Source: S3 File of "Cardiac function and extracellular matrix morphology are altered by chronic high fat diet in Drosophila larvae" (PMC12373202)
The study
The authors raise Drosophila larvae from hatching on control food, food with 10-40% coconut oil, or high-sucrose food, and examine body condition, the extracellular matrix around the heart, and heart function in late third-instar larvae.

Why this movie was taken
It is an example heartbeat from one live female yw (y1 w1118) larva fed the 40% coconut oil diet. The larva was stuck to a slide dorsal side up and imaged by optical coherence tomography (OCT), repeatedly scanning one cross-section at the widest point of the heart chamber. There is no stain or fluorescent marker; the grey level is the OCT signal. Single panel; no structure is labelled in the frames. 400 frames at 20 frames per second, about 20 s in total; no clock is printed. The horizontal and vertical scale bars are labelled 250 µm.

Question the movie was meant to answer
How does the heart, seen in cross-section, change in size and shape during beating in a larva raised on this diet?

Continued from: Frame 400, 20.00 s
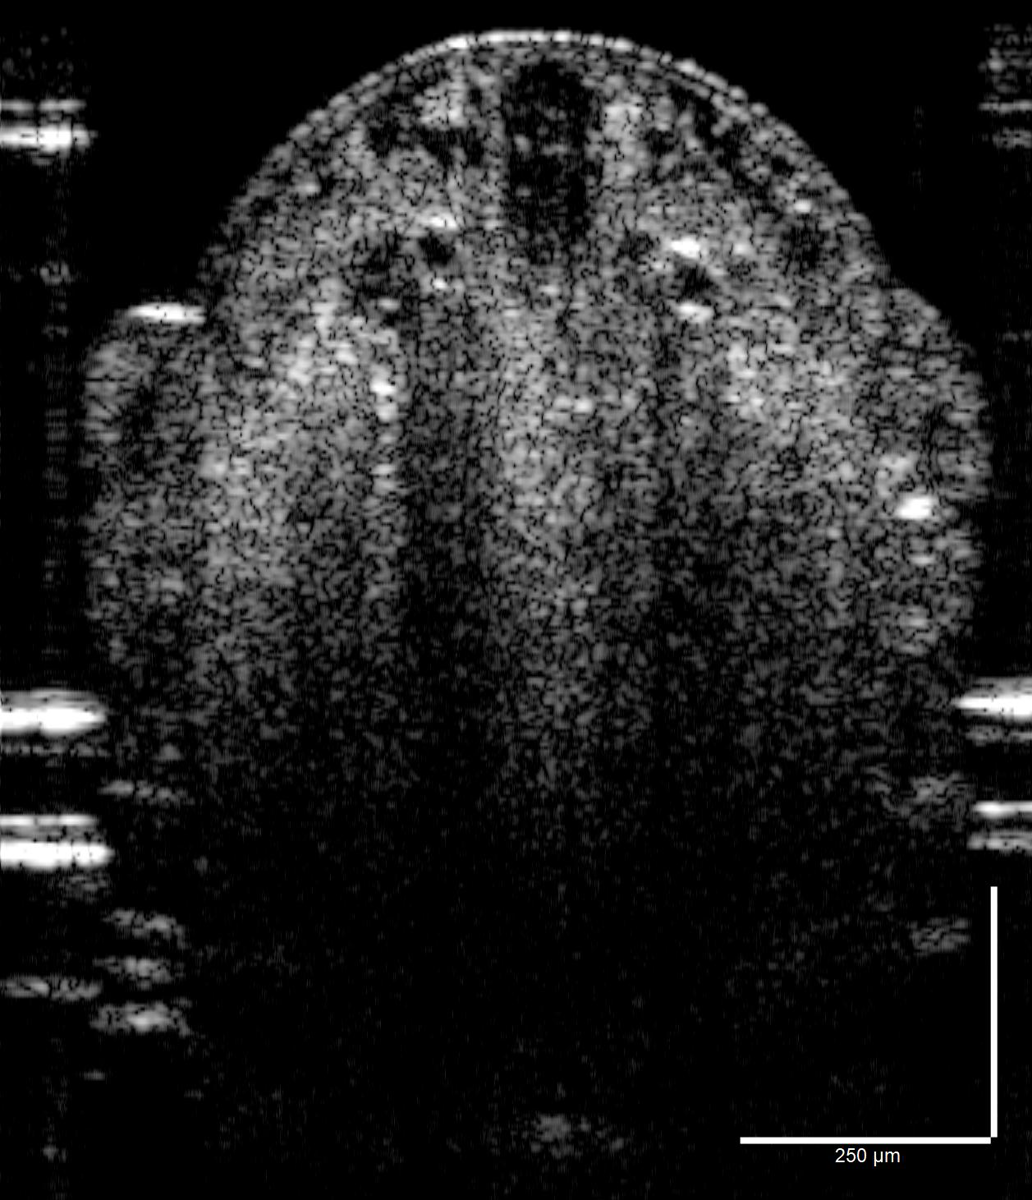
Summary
The larval heart is known to beat myogenically: two rows of cardiomyocytes narrow a hemolymph-filled tube, and the matrix and alary muscles help reopen it. In this unstained section the weakly scattering midline space is probably the lumen, because it narrows and reopens rhythmically under a still cuticle.

The heart is wide near 0.2 s, narrow by 0.40 s and open again by 0.50 s. It then contracts every 0.39 s on average, about 50 times in 20 s or 2.5 beats per second, without a pause. Diastolic size stays the same to the end, but the contractions differ in strength: the floor lifts far near 0.80, 2.36, 3.96, 5.51, 9.47 and 17.40 s and hardly at all near 3.56, 5.92 and 9.83 s. Shortening often takes about 0.1 s and opening 0.1-0.2 s, probably as cardiomyocytes release tension and their attachments recoil. Neighbouring tissue moves with the beat, so contraction probably pulls on structures beyond the heart wall.

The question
The movie answers this for one larva. The lumen changes from a broad, deep chamber, about 105 µm wide and 205 µm deep, to one about 75 µm wide and 180-185 µm deep. It loses roughly 30% of its width, or nearer 20% if a dim strip along one border lies outside the lumen, and about 10% of its depth, and never visibly closes. Both side borders draw in, and the floor follows within about 0.02 s on average, sometimes leaving an off-centre deep cleft, as at 8.22 and 9.52 s. The best evidence is 0.20-0.50, 9.37-9.62 and 19.60-20.00 s. Contrast jumps between about 7.4 and 11.1 s distort single-frame sizes, and speckle hides the wall, so true closure may be underestimated.

In the paper's control movie the heart is a round ring in clear space that shrinks by nearly 40% in both directions with almost the same stroke every beat. Here it is a tall slot packed between scattering tissue, its narrowing is mainly side to side, and its stroke varies. Two single larvae cannot show that coconut oil causes the difference.

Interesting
Contraction strength varies while filling does not. Strong and weak beats alternate from 5.51 to 6.72 s, and deep contractions often recur four beats apart, more regularly than chance would give. Some contractions may spread incompletely through the cardiomyocytes, or the heart may shift through the plane. I am fairly confident of the variation but not of its cause; calcium imaging of the cardiomyocytes beside volumetric OCT would test it.

The dorsal trachea on one side strengthens its lower reflection in filling and weakens it in systole, faintly in the first seconds and strongly after about 14 s. The heart may tug its neighbours through matrix or alary muscles, while slow tissue drift changes which part of the trachea is in the plane. I am fairly confident of the coupling but not of the route; cutting alary muscles or reducing Pericardin would test it.

A bright streak sits at one place in the lumen in bursts from 15.7 to 18.8 s, in systole and diastole alike, then is gone. It is probably tethered, perhaps an ostial lip, a wall fold or attached hemocytes. Confidence is moderate for tethering and low for identity; GFP-labelled hemocytes or adjacent planes would help.

A dark pocket lateral to the opposite trachea comes and goes until about 8 s, then mostly disappears, returning weakly after 17 s, as the surrounding pattern changes. Trachea, fat body or muscle probably slid through the plane while the heart kept beating. I am moderately confident of a local change, not its cause.

